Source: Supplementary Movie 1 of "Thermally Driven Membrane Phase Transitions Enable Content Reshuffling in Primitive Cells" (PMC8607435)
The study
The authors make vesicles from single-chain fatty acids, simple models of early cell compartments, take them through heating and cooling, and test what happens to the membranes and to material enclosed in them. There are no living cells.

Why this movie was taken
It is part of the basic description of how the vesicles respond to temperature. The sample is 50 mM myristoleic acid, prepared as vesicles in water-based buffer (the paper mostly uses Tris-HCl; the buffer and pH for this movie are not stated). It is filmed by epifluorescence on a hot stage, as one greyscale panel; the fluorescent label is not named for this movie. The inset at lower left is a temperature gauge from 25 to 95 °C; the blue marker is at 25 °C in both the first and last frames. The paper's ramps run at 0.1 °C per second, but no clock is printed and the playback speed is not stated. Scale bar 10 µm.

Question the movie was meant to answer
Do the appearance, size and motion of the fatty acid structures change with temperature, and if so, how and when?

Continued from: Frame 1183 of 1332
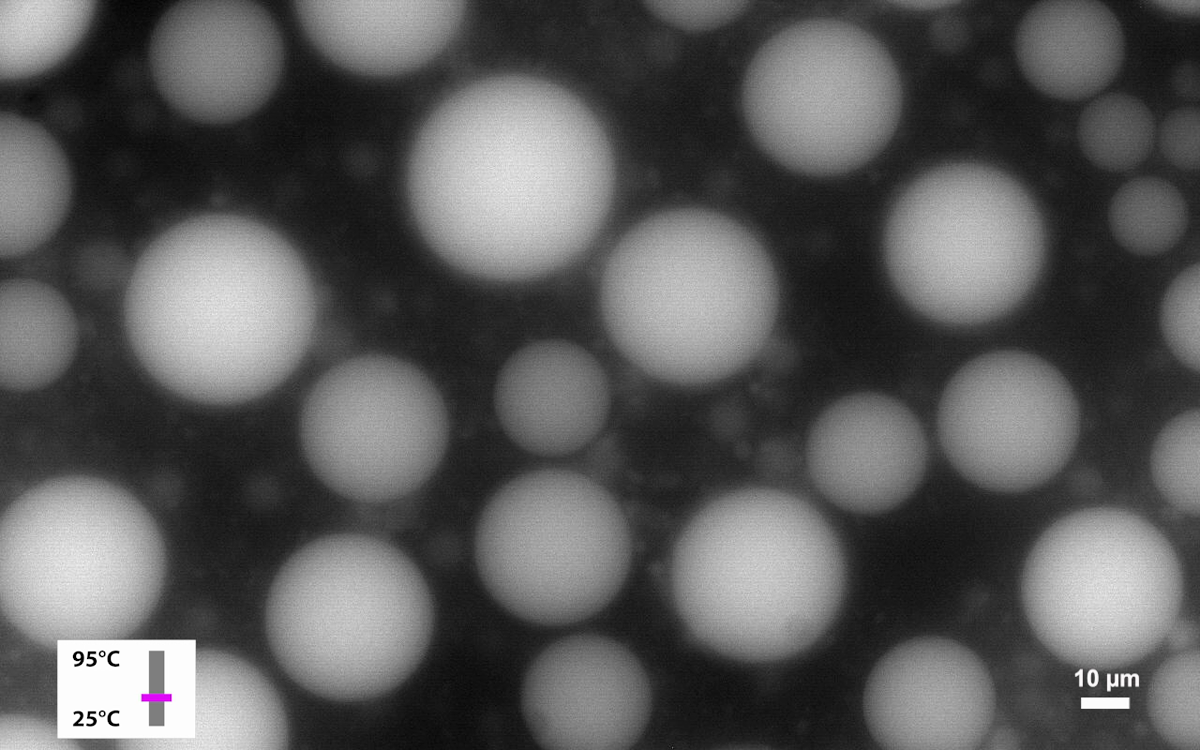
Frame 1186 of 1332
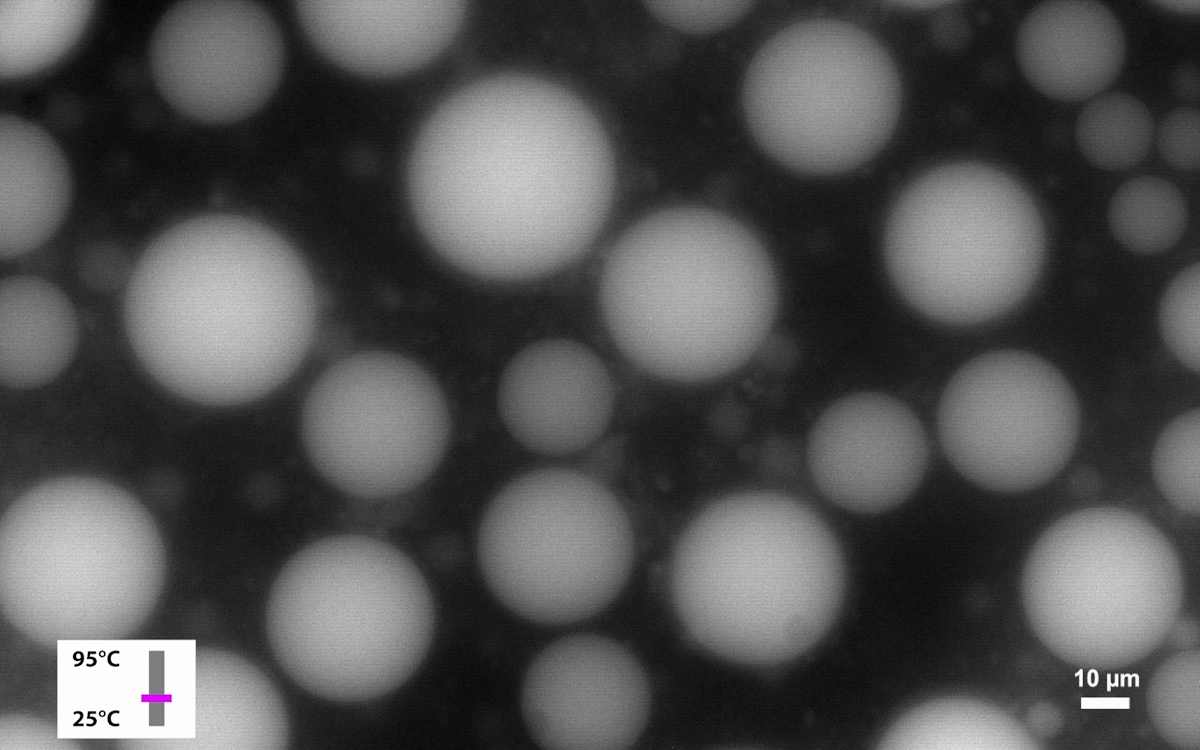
The fatty acid is still liquid oil at about 50 °C, and films between droplets can still rupture. At the lower right, a droplet of about 27 µm vanishes within two frames, and a larger, brighter cap takes its place at the bottom edge. The visible arc suggests a body of roughly 38 µm, so the droplet probably merged with one just outside the field. Its partner, about 33 µm if volumes pooled, was never seen, so this merger cannot test the size rule. Drift out of view is less likely, because neighbouring droplets shift only about a micrometre.

Coming so soon after the last merger, it shows that coalescence continues during cooling, though two events do not establish a faster rate.

Two droplets near the bottom carry a dim round patch about 5 µm wide, but the same spots sat at the same places before any droplet existed, so they are marks in the imaging path and not water pockets. No membranes or other sign of rehydration is visible yet.

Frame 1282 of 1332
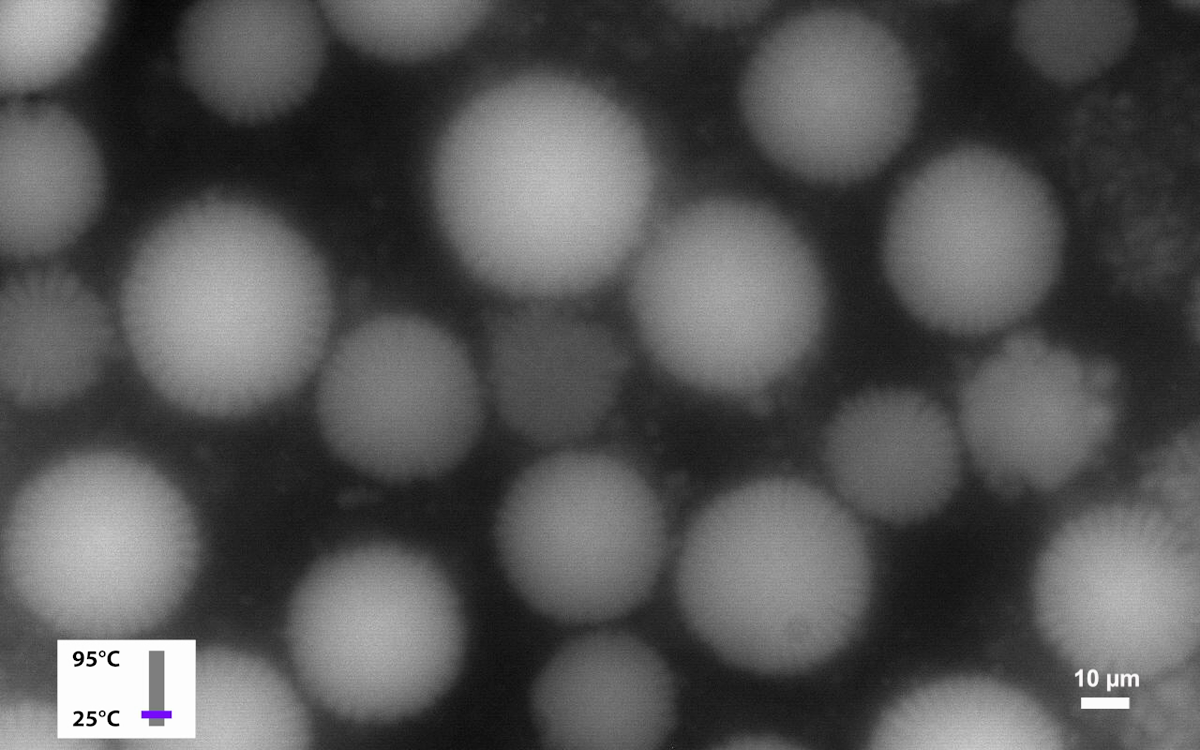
The fatty acid is now turning from oil back into hydrated, probably membrane-like structures as cooling passes from about 50 to 33 °C. At the upper right, three of the smallest droplets dim and roughen from about 45 °C, then by about 36 °C break into a granular cloud of roughly 1–2 µm bodies. Another, about 30 µm across, later grows round buds. Fine radial ridges spread around many larger rims from about 40 °C down.

Recharged headgroups probably draw in water and stack into bilayers at the surface, pushing outward like myelin figures; vesicle walls are not resolved. Swelling supports uptake: the largest droplet widens from about 44 to 47 µm, and a central one from 25 to 28 µm while dimming by nearly a third, more than the largest, as dilution of its label would predict. Small droplets change first, fitting their greater surface per volume, so the earlier 1–3% widening may have been the start.

No merger is evident, even where large droplets touch, perhaps because lamellar coats block film rupture. The reversal is real but hysteretic, starting far below the heating transition.

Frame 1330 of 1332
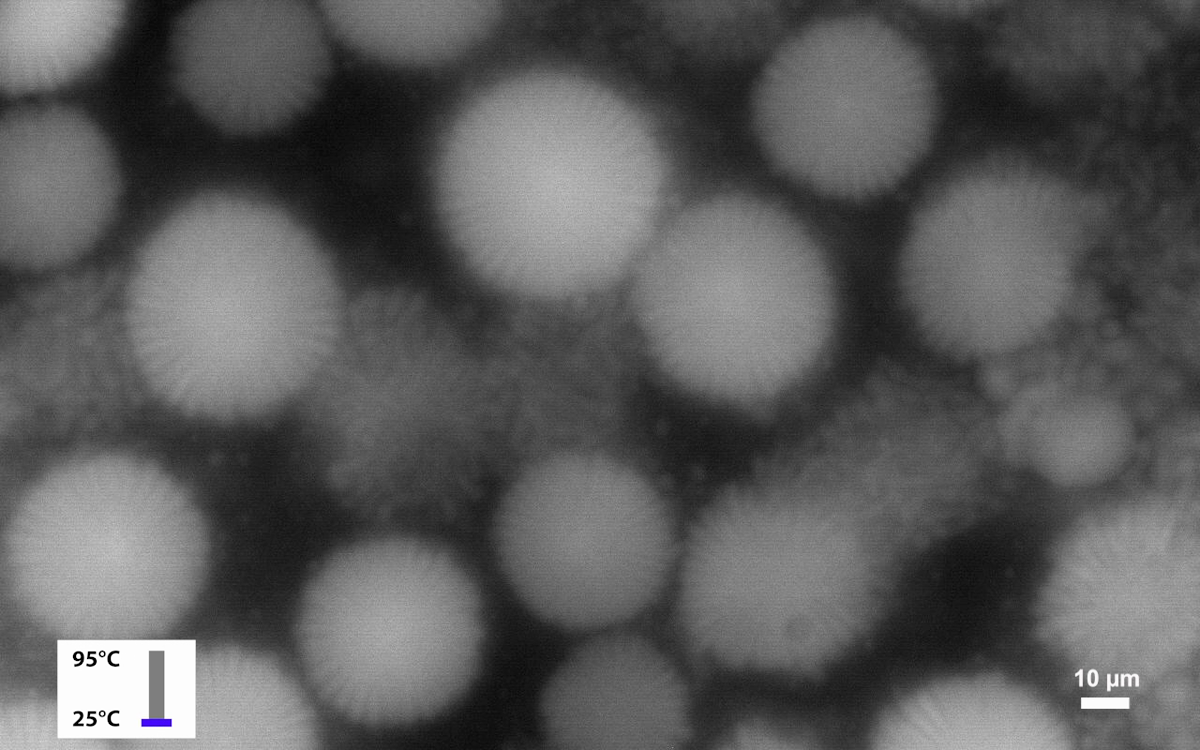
The fatty acid's return from oil to hydrated structures now speeds up, as cooling reaches 25 °C. The dim, swollen central droplet turns ragged and granular first. Right of centre, a 28 µm droplet grows coarse ridges, then loses its outline and spreads into a dim granular cloud, probably of vesicles. A 34 µm droplet left of centre stays compact longer, then disperses. The budding droplet sheds material mostly to one side, leaving a smooth core of about 21 µm, so hydration probably strips oil from the surface inward.

Large droplets mostly persist, widening slightly (the largest from 47 to 48 µm) as their ridges deepen. Size is not the only control, as I had implied: a 30 µm droplet at the bottom remains whole while the 34 µm one breaks up. Two larger droplets blur beside clouds, through local breakup or overlap. No merger is evident.

The cycle is thus chemically reversible but unfinished: at the starting temperature, oil, ridged droplets and granular clouds coexist. Vesicle walls remain unresolved, and renewed encapsulation is untested.

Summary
Myristoleic acid moves between hydrated membrane and oil as heat shifts chain packing, hydration and probably headgroup charge. Times below assume the paper's 0.1 °C per second ramp, about 1.8 s per frame. From 25 °C, separate bodies of 1–8 µm, probably vesicles, persist to about 80 °C (frames 1–316, about 9 minutes), jostling and drifting while they lose contrast against a nearly steady background. Around 90 °C, smooth droplets appear and grow (by frame 400). The name "oil" is an inference, supported by rapid rounding and by large mergers that conserve volume rather than surface; small mergers run about 5–8% wider than that, probably because unresolved bodies join too. At 95 °C, for roughly 15 minutes, droplets coarsen from at most 9 µm to about 42 µm, mainly by coalescence, in bursts separated by pauses. Cooling begins near frame 927, yet droplets remain liquid to about 50 °C, with a few late mergers (frames 1156–1186). From about 45 °C the smallest droplets dim and roughen, then break into granular clouds, and larger ones grow radial ridges (frame 1282). At 25 °C the conversion is incomplete (frame 1330).

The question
Yes: appearance, size and motion all change with temperature. Small bodies become large smooth droplets around 90–95 °C (frames 316–400), which coarsen to tens of micrometres (frames 493–988) and turn ridged or granular below about 45 °C (frames 1186–1330). Motion first speeds up: mean-square jostling steps rise three- to fivefold between about 27 and 87 °C, roughly as hotter, thinner water predicts. It then gives way to nearly stationary droplets that move mainly when they merge. The movie answers clearly for appearance and size, and partly for motion, because flow, focus and possible attachment to the glass confuse it. It does not prove molecular structure: bilayers, protonation and leakage are unresolved, and one sample with an unnamed label cannot show how general the temperatures are.

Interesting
1. Conversion is strongly hysteretic: droplets form near 90 °C but visibly rehydrate only below about 45 °C. Slow water entry or a barrier to forming bilayers could explain this. The gap is certain here, its cause is not. Holding at 60 °C during cooling, varying ramp rate, and comparing Tris with a buffer whose pH changes little with temperature would separate kinetics from equilibrium.

2. Rehydrating droplets develop ridges, swell (the largest from 44 to 48 µm, roughly a third in volume if spherical) and sometimes disperse, and size alone does not decide which. This suggests myelin-like growth that might enclose surrounding solutes. I am moderately sure of hydration, unsure of encapsulation. Polarized light, X-ray scattering and a water-soluble dye added before cooling would test both.

3. Touching droplets wait, then merge in cascades, while well-spaced ones widen slowly, by about 15–25% over most of the hot hold, and none is seen to shrink. Charged soap may stabilize the water films. Heating could thus pool lipid and oil-soluble cargo from many compartments. I am confident about coalescence, not about mixing. Differently labelled populations and varied pH or salt would test this.

